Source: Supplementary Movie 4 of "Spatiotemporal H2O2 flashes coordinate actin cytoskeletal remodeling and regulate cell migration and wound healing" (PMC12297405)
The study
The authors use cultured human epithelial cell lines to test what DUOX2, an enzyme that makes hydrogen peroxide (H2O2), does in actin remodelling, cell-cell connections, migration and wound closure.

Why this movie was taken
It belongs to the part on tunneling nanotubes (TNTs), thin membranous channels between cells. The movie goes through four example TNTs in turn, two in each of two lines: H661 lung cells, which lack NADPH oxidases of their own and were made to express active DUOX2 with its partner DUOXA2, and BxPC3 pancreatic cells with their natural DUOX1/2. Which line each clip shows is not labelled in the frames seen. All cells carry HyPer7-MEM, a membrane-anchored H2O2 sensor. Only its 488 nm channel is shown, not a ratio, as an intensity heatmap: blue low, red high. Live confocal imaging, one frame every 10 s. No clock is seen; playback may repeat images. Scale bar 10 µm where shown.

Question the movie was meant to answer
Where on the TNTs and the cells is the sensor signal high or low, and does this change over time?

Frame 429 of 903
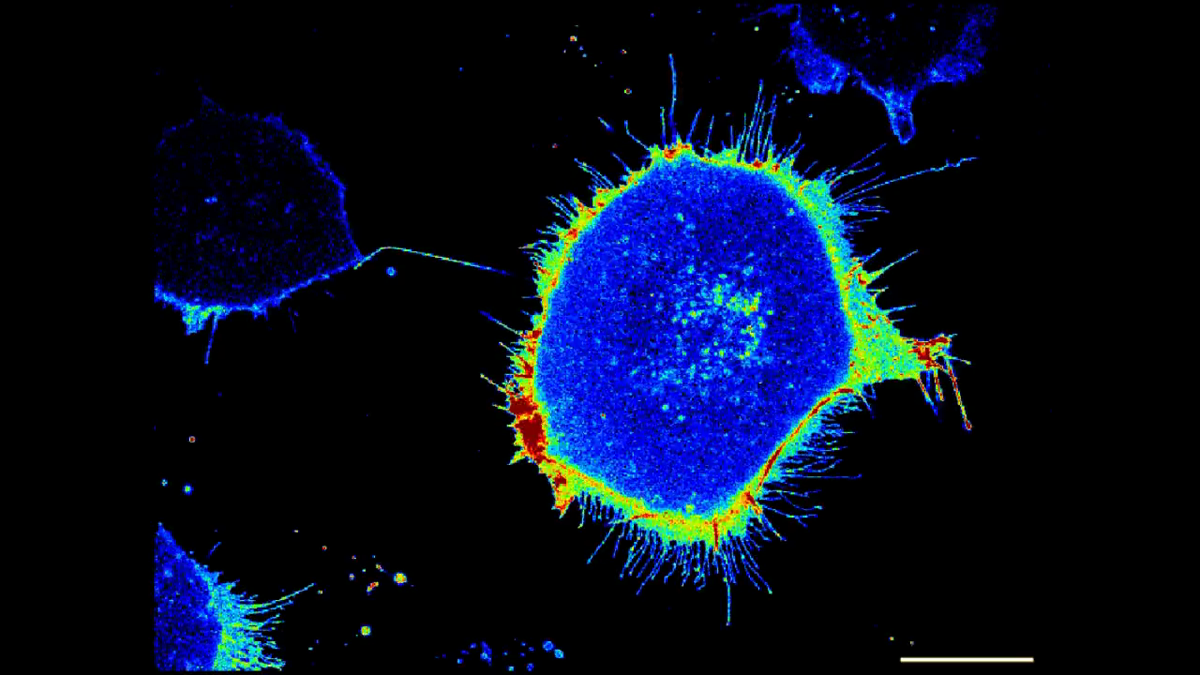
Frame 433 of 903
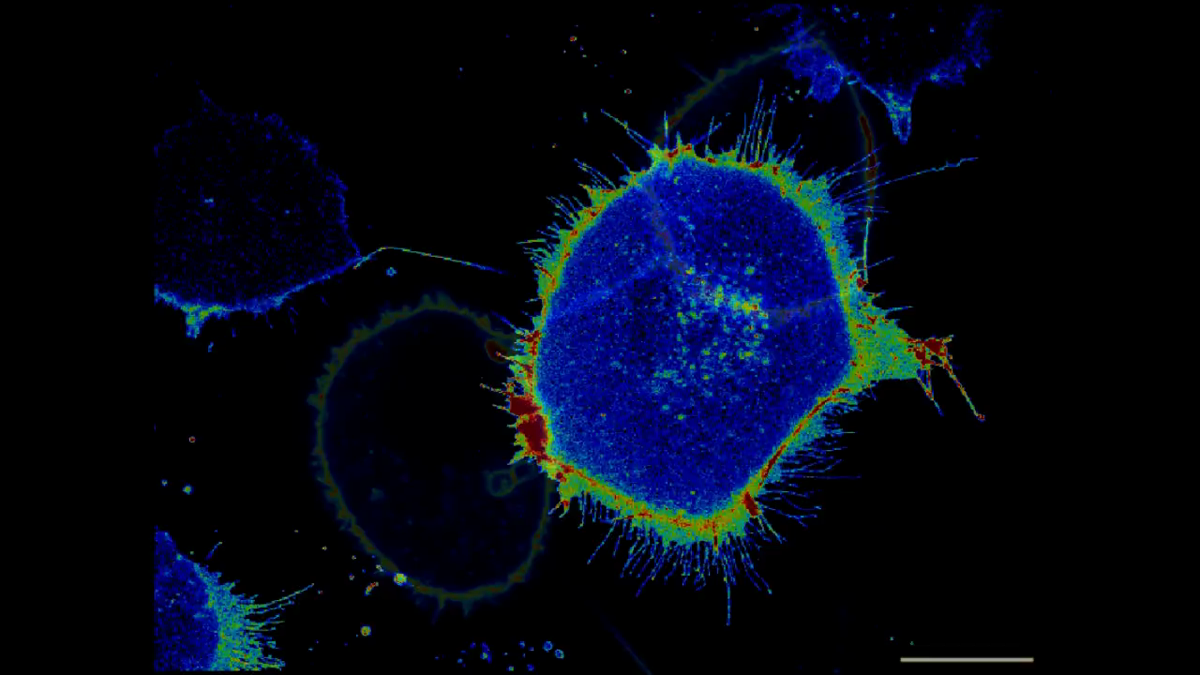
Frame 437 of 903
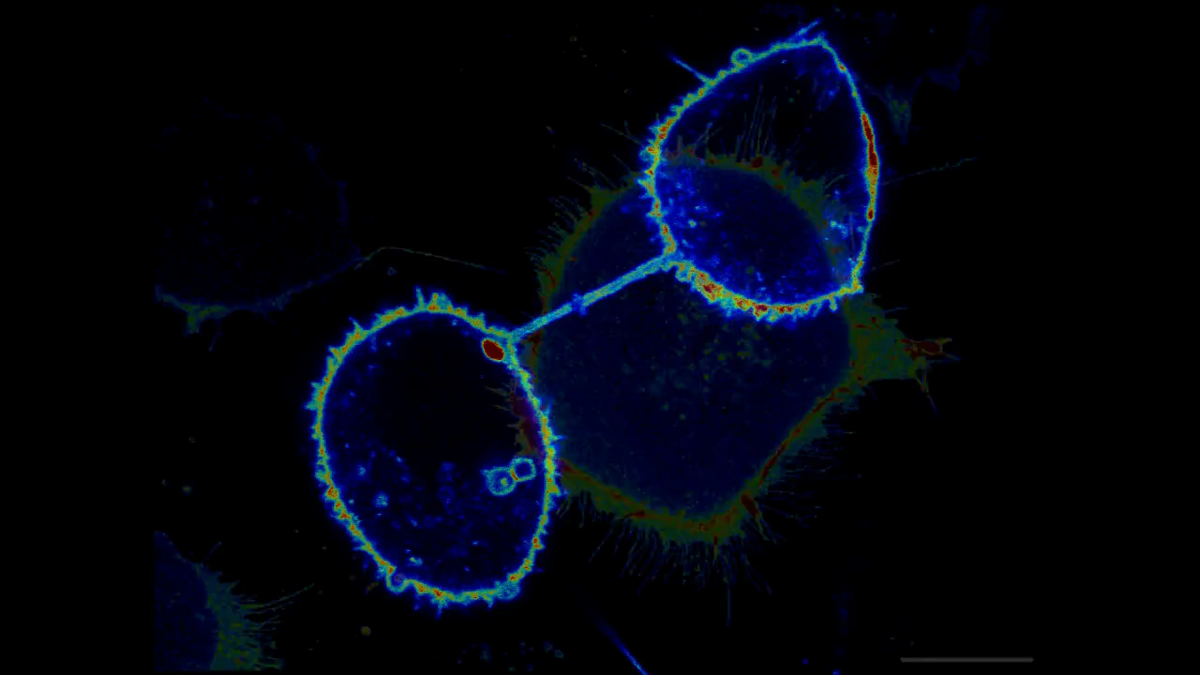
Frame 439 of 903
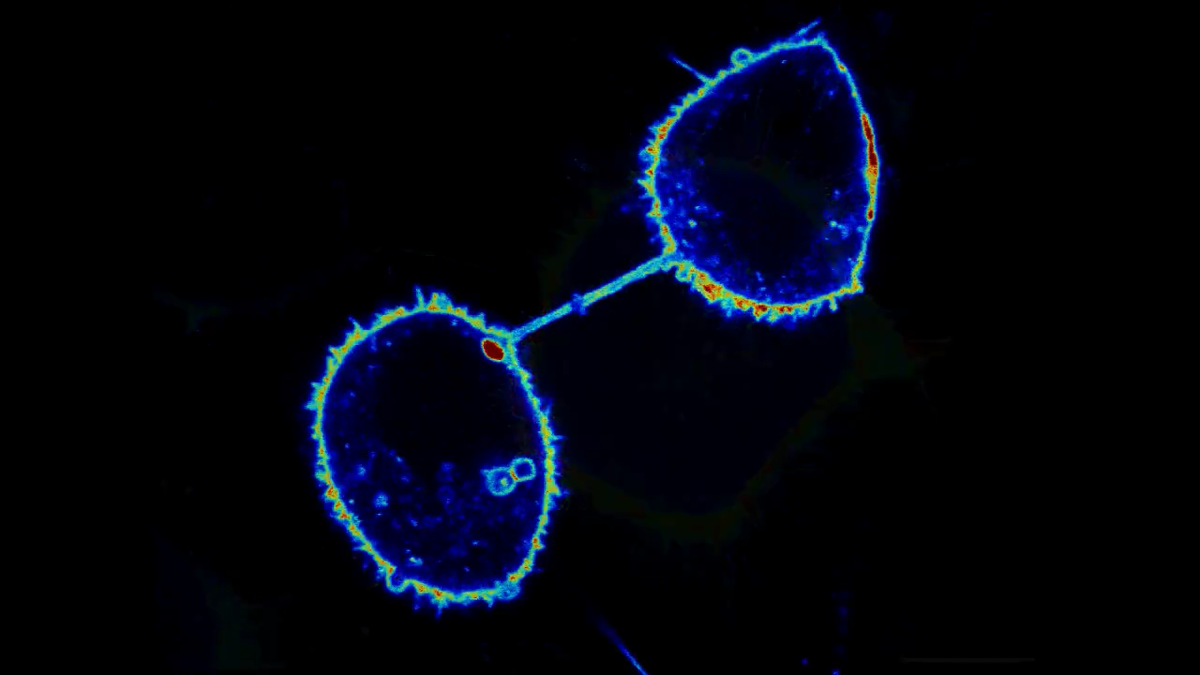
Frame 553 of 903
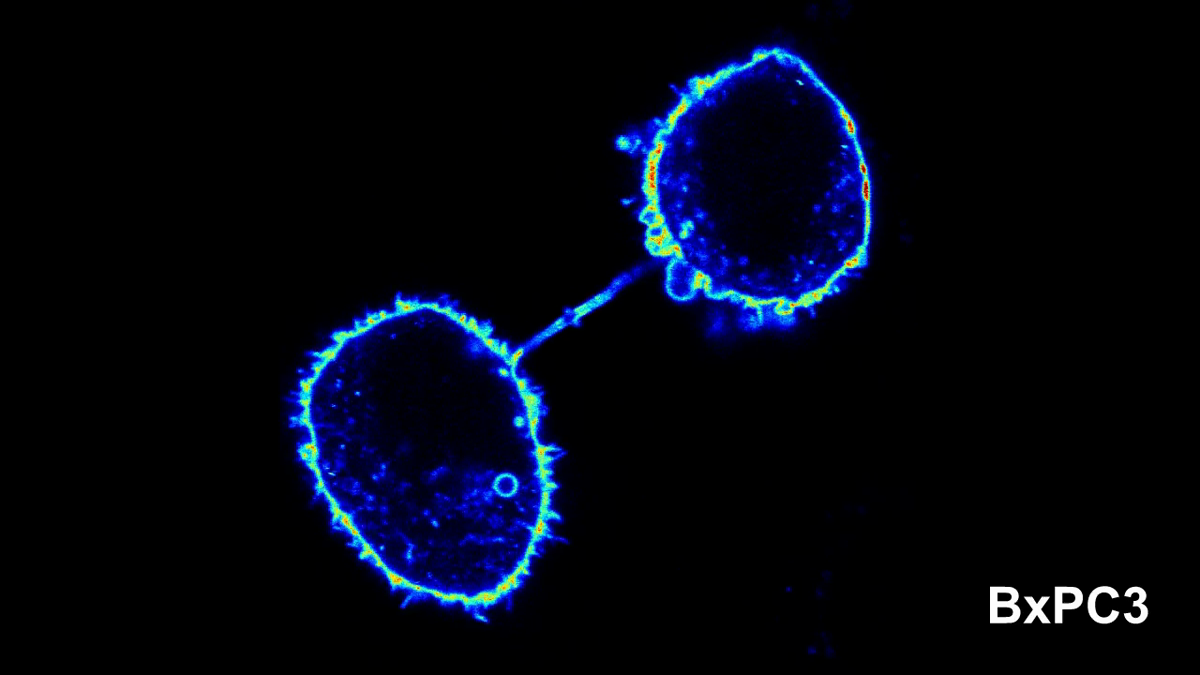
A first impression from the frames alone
Fixed collar divides the bridge into unlike halves, so the bridge may be a late cytokinetic bridge. Seen: a small collar stays near mid-bridge through cell rounding, with lower signal than the shaft at 439. The upper segment is often a wide two-edged tube, while the lower one looks thinner and dimmer (463, 592, 618). No swelling is seen to cross the collar. The two cells are similar in size. Known: a midbody sits centrally in the bridge between sister cells and can restrict passage. Inference: it could be a midbody, or the join between two protrusions. If a midbody, this is not a TNT in the usual sense, which affects how its H2O2 signal is read. Tilt explains part of the late dimming of the lower half.

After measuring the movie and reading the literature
Two "nanotubes" look like leftover cell-division bridges
Both pancreatic-cell "tunneling nanotubes" in this movie (2 of 2) carry one lasting, dim disc between the cells, the shape expected of a bridge left by cell division, but no division was filmed and no marker of such a bridge was stained.

When a cell divides, its daughters stay joined for a while by a membrane tube with a dense disc, the midbody, between two arms. A tunneling nanotube instead forms between separate cells and is expected to be an open channel. Which does the first BxPC3 clip show? The tests that would decide it, a filmed division, midbody staining and dye passage, are not available, so the answer rests on shape in two bridges.

The collar is real. It is seen in 45 of 45 distinct images, about 7.5 minutes of one bridge. It is a flange about twice the shaft width, with a core at 0.44 of the signal of the arms. It is off-centre (0.39) and its distance to each cell drifts. The claim of unlike halves is weaker than stated: in focus, the lower arm is about 12% dimmer and 10% narrower, and the larger differences look like tilt. Bulges occur in the upper arm only and none is seen to cross.

The second BxPC3 pair also has one dim transverse disc, seen by eye from 671 to 833. A brighter bead stays 12.8 +/- 0.8 px from it in 26 of 26 kept images up to 723; after that its fate is unclear. Neither of the two H661 structures has such a disc: one carries bright hollow swellings, the other a bright bulge that slides along. Movie 2 shows no comparable disc and Movie 6 no bridge.

The shape matches the midbody: rings of about 1.4 um with membrane bulging outwards, and the mid-tube gap already used to tell closed cytokinetic bridges from open nanotubes. I commit to a sister-cell bridge at 83% for the first pair and 65% for the second. Against it: the off-centre collar, a 17% difference in cell area in pair 1, cells of plainly unlike size and content in pair 2, and serum starvation, which should make divisions rarer. A join between two protrusions is the main rival and is not excluded.

The paper calls these TNTs; I found no mention of midbodies, and its TNT count, in H661 cells by light microscopy, states no exclusion of sister bridges. This finding does not test that count. It questions only the two live BxPC3 examples; the fixed BxPC3 TNT has no midbody stain. The confusion of midbody bridges with nanotubes is known. What is new is this likely case in a published movie.

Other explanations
1. Junction of two protrusions, one from each cell (about 11% for bridge 1; up to 25% for bridge 2, where the cells are unlike). For: gives a lasting node, can be off-centre, and allows unlike cells and arms. Against: in bridge 1 the arms are coaxial and nearly equal in calibre (9.3 and 10.3 px) and the node is one dark-cored flange. Not excluded.
2. TNT with a stationary cargo swelling (about 3% for bridge 1). Against: swellings in the two H661 clips are brighter than their shaft; here the centre is darker (0.44) in 36 of 36 measured images up to 613.
3. Passive ring, debris or a filopodium crossing a TNT (about 3%). Against: moves with the bridge, and a similar form is in the second field.
4. Stable intercellular bridge from incomplete cytokinesis rather than one about to abscise: a sub-case of the favoured reading, not separable in 7.5 min.
5. Display, focus or compression artefact: rejected for the collar (45 of 45 images while the bridge moves); accepted as the main cause of the late dimming of the lower arm.

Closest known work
NEAREST: PMC8196063 (opened): paired tubes between human cells, open-ended nanotubes with AGO2 flow against closed-ended cytokinetic bridges with a mid-tube gap at the midbody ring. Same: mid-tube gap and no-flow criterion. Differs: AGO2 and antibodies with division markers; not a membrane H2O2 sensor, not this data. Left as new: only that 2 of 2 BxPC3 bridges in this published TNT movie have this look.
PMC4901327 (opened): dark-zone rings of 1.43 um and membrane bulges. Same: geometry. Differs: ultrastructure.
PMC13298772 (opened): midbody and anillin markers tell cytokinetic bridges from TNT-like connections; length alone did not. Differs: mouse cerebellum.
PMC5331220 (opened): MICAL1 oxidises bridge F-actin for abscission; its loss gives extensions and blebs around the midbody. Differs: no H2O2 or NADPH-oxidase passage found in it.
PMC9562025 (opened): TNT detection tool; no match for midbody, dividing, cytokine or mitosis.
PMC6013499 (abstract only): TNTs in pancreatic cancer cells.

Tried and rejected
A first collar detector jumped to bulges in late frames (597, 637, 657) and was replaced. Template tracking of the second disc drifted at 749-763 when bright membrane swept over, so its positions there are not used; persistence to 833 rests on inspection, and identity across those sweeps is inferred. The 26 bead images are every second file frame and were not proven to be 26 separate time points. Automatic tracking of the H661 clip 2 swelling was unreliable; only the visual result is used. 'Strongly unlike halves' was rejected as mostly focus. Absolute size could not be fixed without a scale bar.

